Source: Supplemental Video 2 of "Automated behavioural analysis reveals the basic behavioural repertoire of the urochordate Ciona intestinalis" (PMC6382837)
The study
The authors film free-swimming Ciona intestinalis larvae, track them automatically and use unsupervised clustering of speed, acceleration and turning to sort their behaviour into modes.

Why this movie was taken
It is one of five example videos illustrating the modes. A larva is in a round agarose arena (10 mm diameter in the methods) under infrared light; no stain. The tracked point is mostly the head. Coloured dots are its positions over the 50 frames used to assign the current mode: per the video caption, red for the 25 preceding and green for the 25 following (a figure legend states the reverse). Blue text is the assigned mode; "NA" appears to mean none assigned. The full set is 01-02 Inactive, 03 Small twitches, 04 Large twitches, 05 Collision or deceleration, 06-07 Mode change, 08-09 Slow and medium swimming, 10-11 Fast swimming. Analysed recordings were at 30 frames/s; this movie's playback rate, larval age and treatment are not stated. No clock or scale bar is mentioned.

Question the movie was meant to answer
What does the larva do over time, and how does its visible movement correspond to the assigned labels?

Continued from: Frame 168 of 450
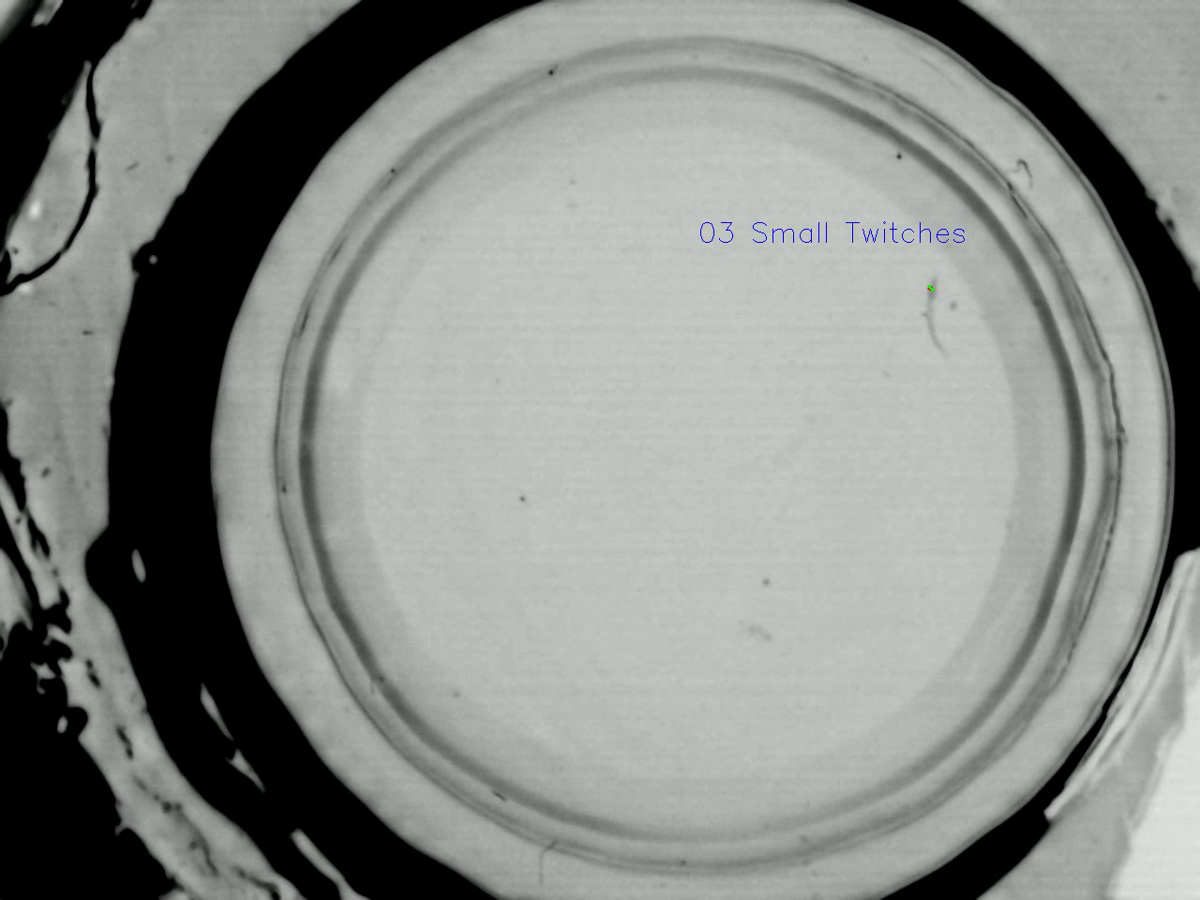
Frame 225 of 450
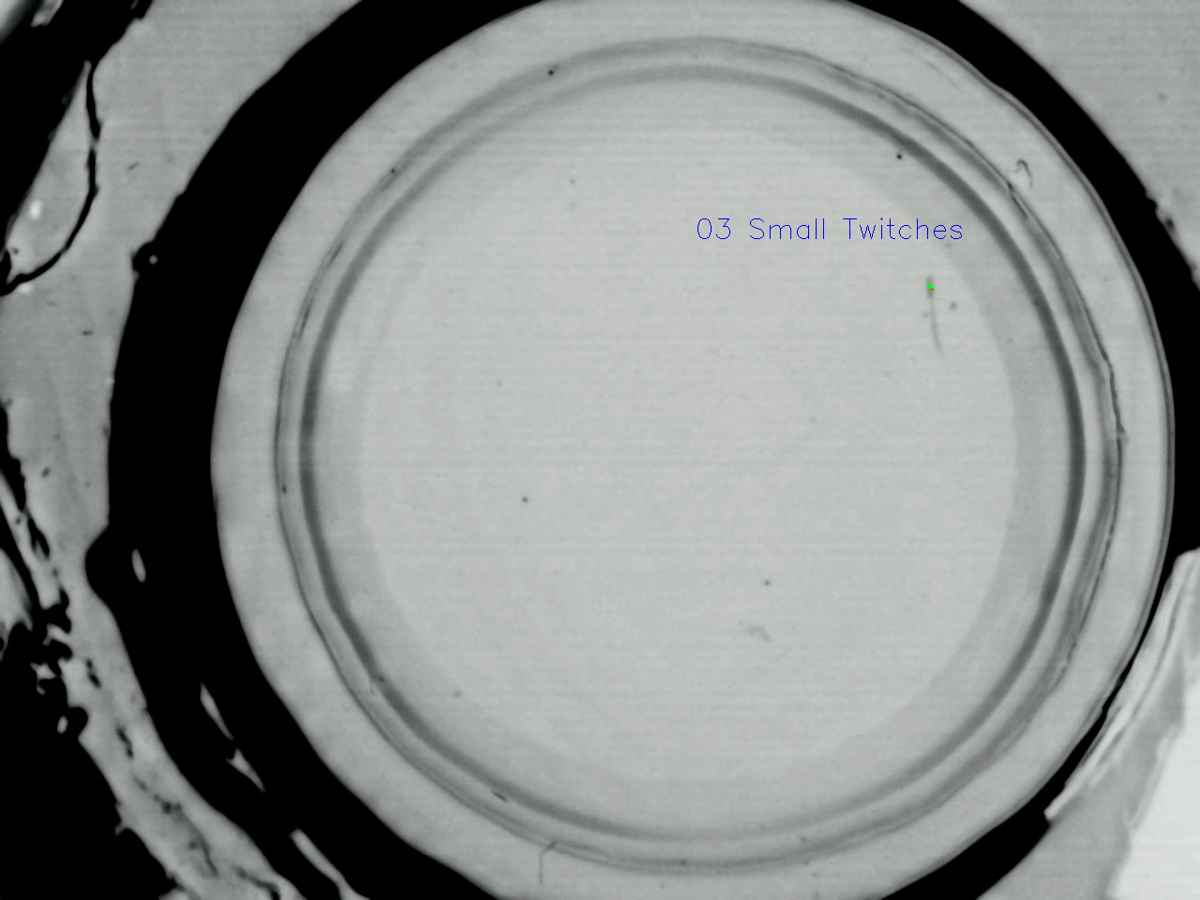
The larva keeps making separate, repeated tail twitches to one side, rather than swimming. The bend seen at 168 peaks at 169 and opens by 171. A deeper one, the strongest so far, follows at 180 to 186, and others at 196 to 198 and 208 to 209, all concave toward the nearer wall. The tail straightens between them. The angle between trunk and outer tail rises from roughly 10 to 20 degrees at rest to between 40 and nearly 60 degrees.

The bends come 12 to 16 frames apart, about two per second at 30 frames/s. Swimming tails beat at 10 to 40 Hz with strict left-right alternation in other work (PMC2822779), so this is a far slower, one-sided output. Probably brief motor-ganglion discharges excite one muscle band. The elastic notochord then restores the tail, sometimes past its resting curve to nearly straight, as at 175 and 222, but with no bow to the other side.

During each bend the snout swings toward the wall while the middle of the tail swings away, so the larva flexes about its trunk base and gains little thrust. "03 Small Twitches" fits at every frame and spans the straight phases because its window includes nearby bends.

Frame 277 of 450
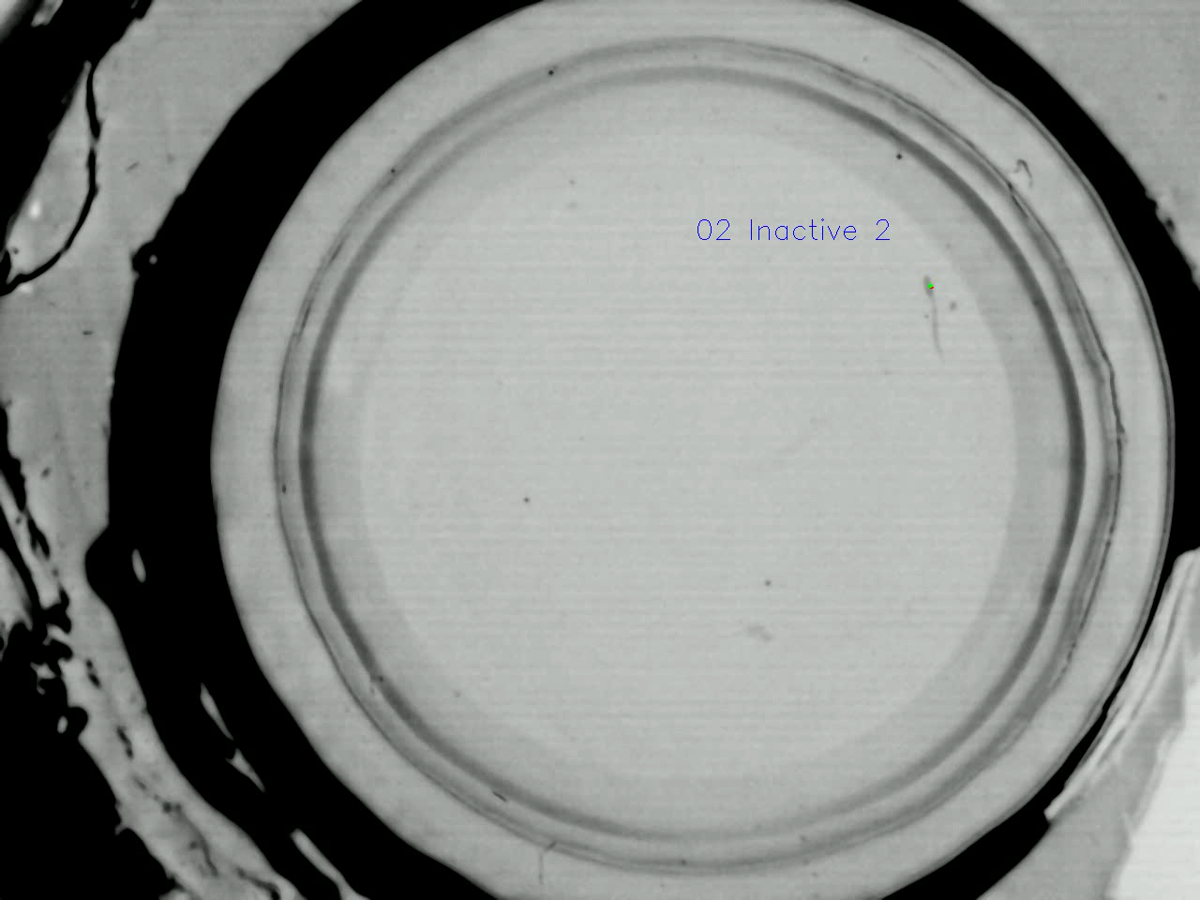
The larva winds down from its twitching phase into rest, without having swum. A weak bend at 227 to 228 is followed by a clear one at 240 to 244, concave toward the nearer wall as before. After that only slight, doubtful curvings appear, near 255, 263 and 275, and the tail is otherwise nearly straight with a gentle distal curve. The trunk keeps its site.

The label stays "03 Small Twitches" through frame 263 and is "02 Inactive 2" from 266, after a one-frame return at 265. The change comes about when the bend at 243 leaves the 25-frame look-back, which fits a label that lags the end of visible movement. The one-frame return shows that the score is near its boundary there.

Probably the motor ganglion's discharges have stopped or become too weak to bend the tail visibly. The return to the same site suggests that the twitches were neither escape attempts that succeeded nor the start of a swimming bout, but attachment remains untested.

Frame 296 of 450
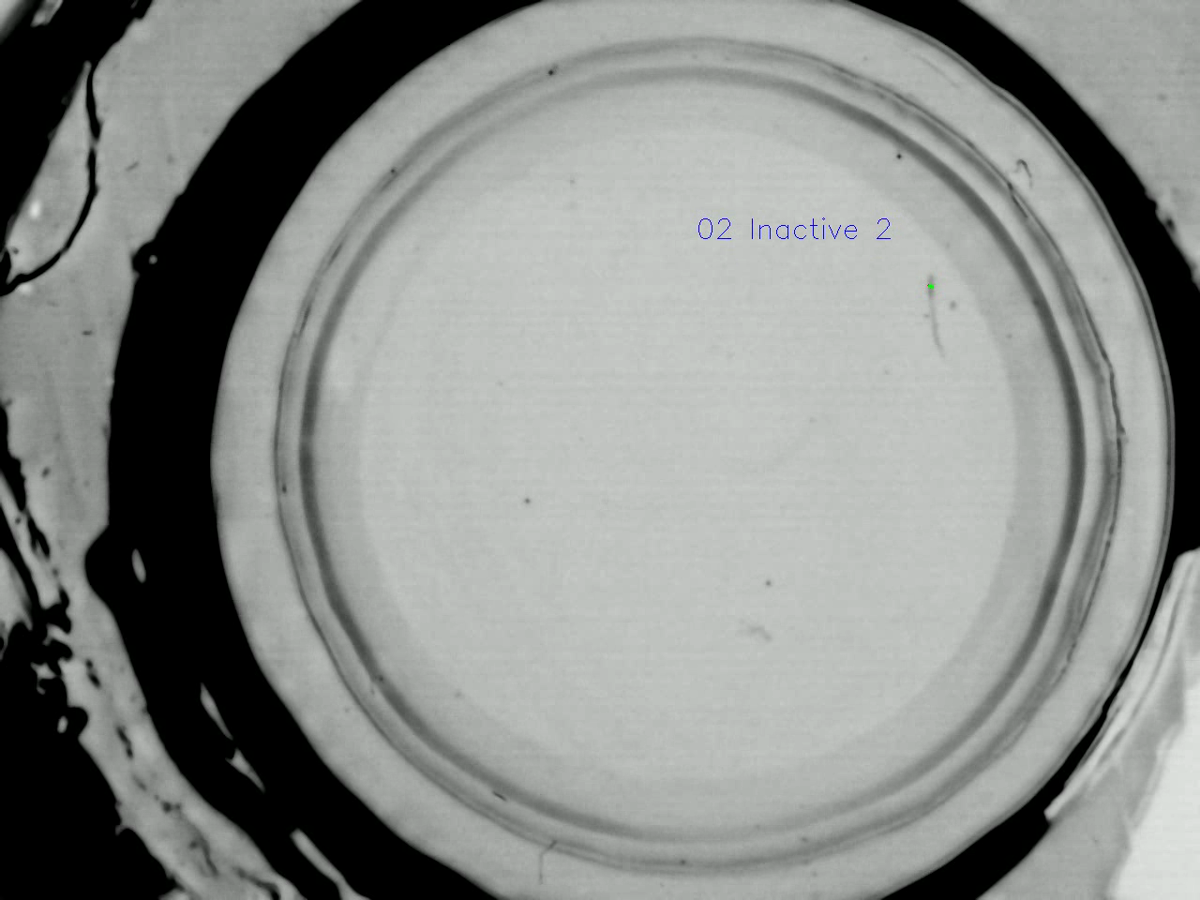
The larva stays at rest, and its motor circuit starts no new bout of twitching or swimming. The trunk holds its place and the tail keeps its near-straight line with a gentle distal curve, with no one-sided bow like that at frame 243. "02 Inactive 2" fits throughout.

The trunk looks slightly narrower at frame 296 than at 277, with a very small change in tilt. The larva could have rolled slightly about its long axis, but the difference is near the limit of resolution and the track positions spread only a little along the body, so I would not call it a twitch.

The quiet label now runs unbroken from frame 266 to 296, about 1 s at 30 frames/s. With the tail still for longer than that, this supports a real end to the twitching phase rather than one borderline score. Probably the motor ganglion has fallen back to a low output, as between the scattered twitches at the start. The rest posture and site are much the same as then, as expected if the larva lies on or is attached to the agarose, but free rest remains possible.

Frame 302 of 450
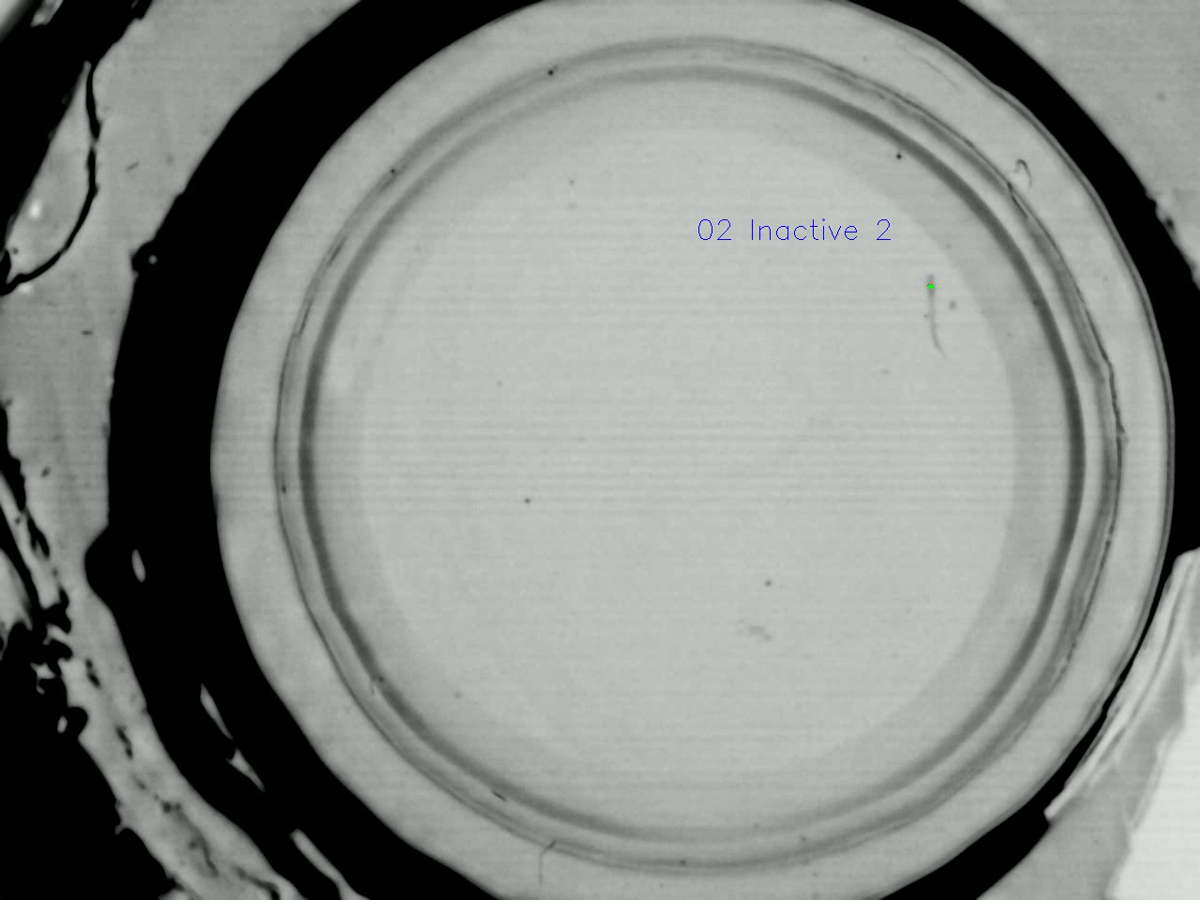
The larva remains at rest, with no visible tail beat or twitch. These seven frames are consecutive, so they test fast beating better than the sparse samples before. Over about 0.2 s at 30 frames/s, the tail keeps its near-straight line with the same gentle distal curve, and the trunk keeps its place and heading. A swimming tail would be expected to show differing bends across these frames, so the two muscle bands are probably not being driven in alternation. Weak contractions that do not visibly bend the tail cannot be excluded.

The trunk looks a little thicker again at frame 302, while the image becomes more banded, so the narrowing I raised at frame 296 as a possible roll was more likely image variation.

"02 Inactive 2" still fits, and the track positions remain tightly clustered. The interval is too short to show whether low motor-ganglion output or attachment maintains the rest.

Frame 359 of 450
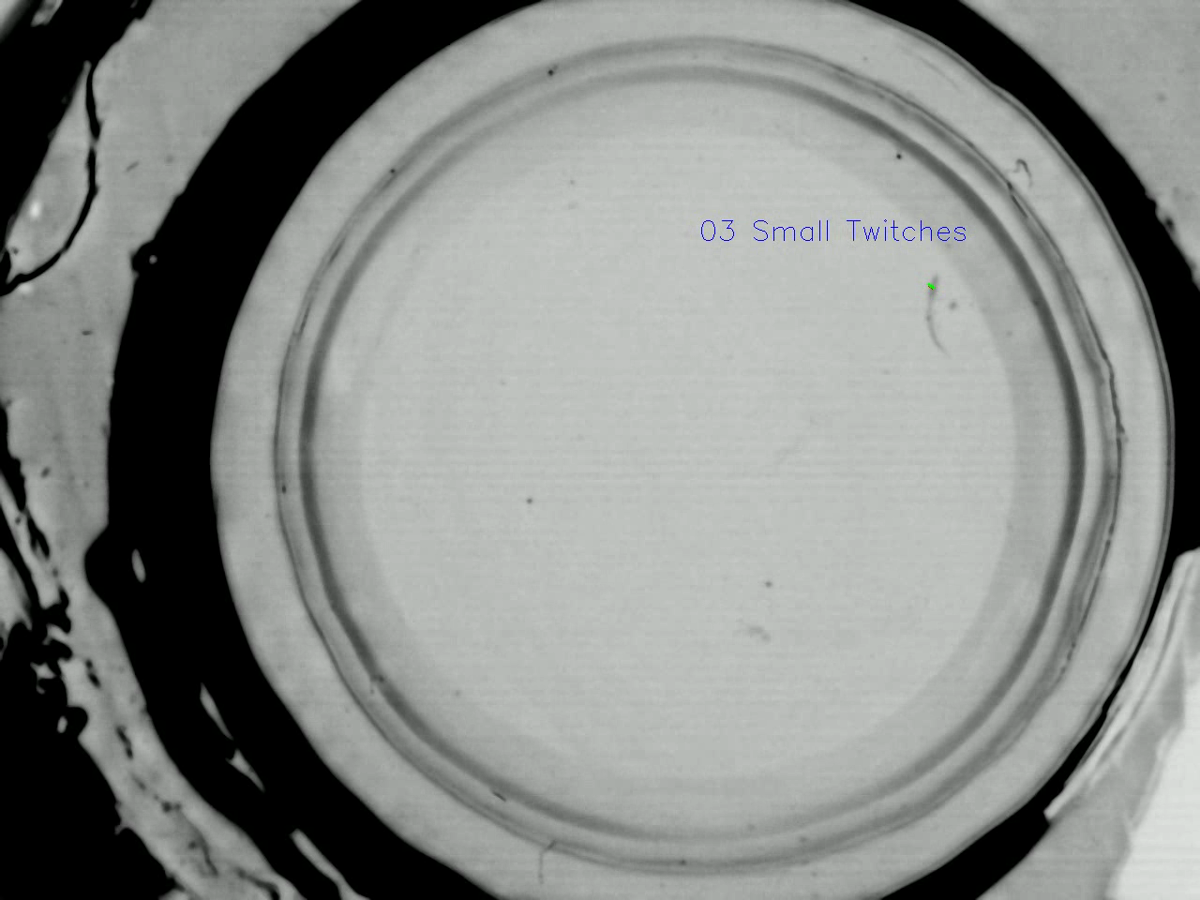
The larva has left rest and is twitching again, still without swimming. Its tail bends at 304 to 306 with a smaller repeat at 308 to 309, then at 325 to 329, at 344 to 345, and from 356 to 359, where it is still bowed. Every bend has its concave side toward the nearer wall and tips the trunk the same way, so probably the same muscle band is shortened each time by a brief motor-ganglion discharge. The last four are 15 to 21 frames apart, a pace close to that of the earlier run. Recurrence after a quiet stretch of about 2 s without a clear bend suggests intermittent output from a still-working motor circuit. The one-sidedness could reflect biased motor drive or contact with the agarose.

The trunk stays at its site, so the contractions produce almost no travel. Lying on the agarose would fit, but so would single bends too weak to propel the animal.

"03 Small Twitches" begins at frame 321, when its window spans the bends at 305, 326 and 345. It did not begin at 305 itself, so again the label seems to need several twitches within its window.

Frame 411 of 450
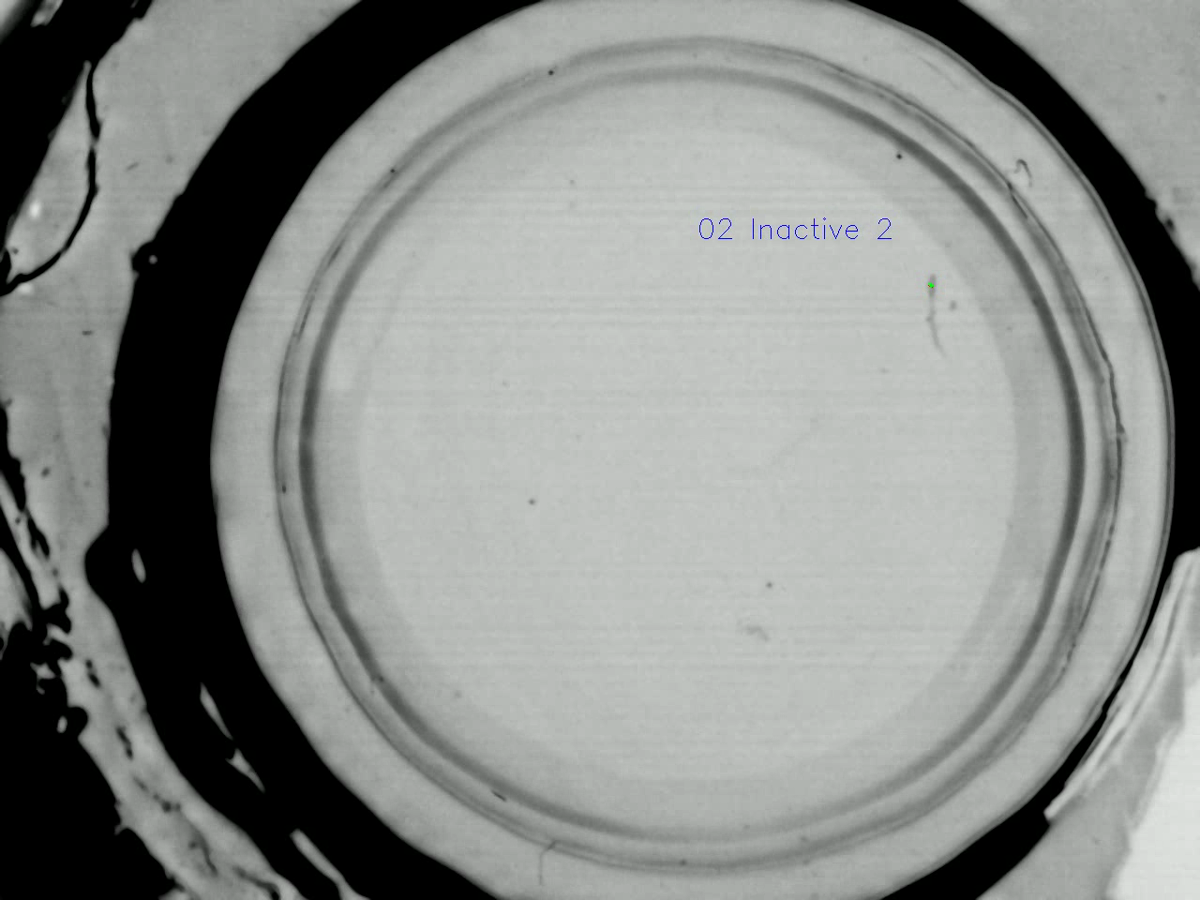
The larva completes its twitch, rests briefly, twitches once more, and settles, again without swimming. The bend peaks at frame 360 and opens by 362, within about 0.1 s if playback is 30 frames/s. A weak bend may follow near 369, and the tail is nearly straight by 375 to 383. A clear bend then builds over 385 to 389, concave toward the nearer wall, and a small one at 395 to 396, after which the tail keeps its gentle distal curve through 411. Probably brief motor-ganglion discharges shorten one muscle band, and the elastic notochord helps straighten the tail as it relaxes. Weak opposing contraction could also help.

"03 Small Twitches" lasts through 385, so it ends when the bend at 360 leaves the 25-frame look-back. It returns for 387 to 388 and is "02 Inactive 2" from 389. The bend at 388 lies within those later windows, so a lone twitch was again scored as inactivity.

As the twitches become sparser, the larva returns to rest instead of building up to swimming. Whether attachment helps to hold the trunk at its site remains unresolved.

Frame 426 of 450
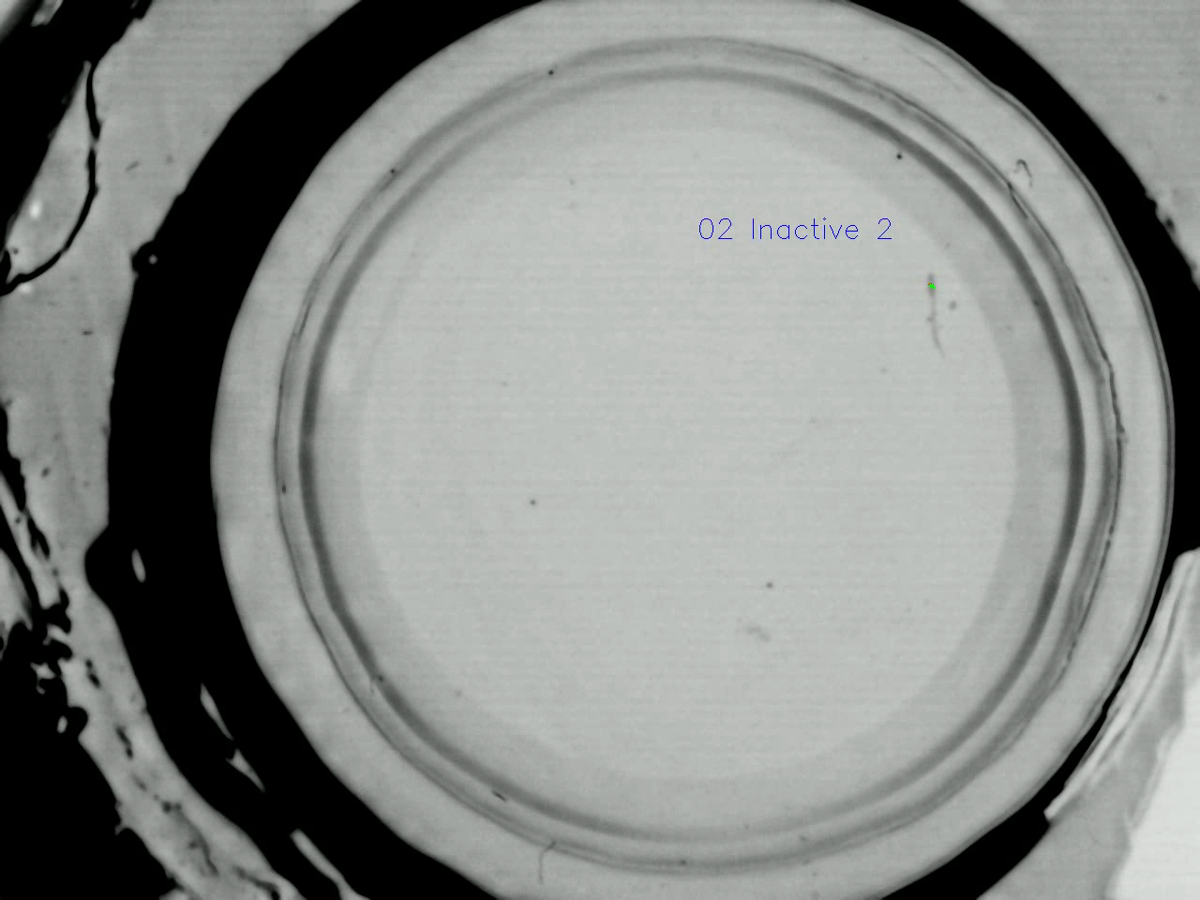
The larva is still at rest, with no new clear twitch and no swimming bout. The tail keeps its near-straight line and gentle distal curve in every frame, with only slight changes of curvature, and the trunk stays at the same site and heading.

The last clear bend was at frame 388 and the last small one at 396, so the larva has now been quiet for about 1 s at 30 frames/s. That is longer than the 12 to 21 frame gaps within its twitching runs, but shorter than the pause of about 2 s between them. Probably the motor ganglion is again in a low-output state, with neither muscle band driven enough to bend the notochord; attachment could explain the fixed trunk, but not by itself the still tail.

"02 Inactive 2" fits, and the slight spread of track positions along the trunk at frame 426 is within the earlier jitter.

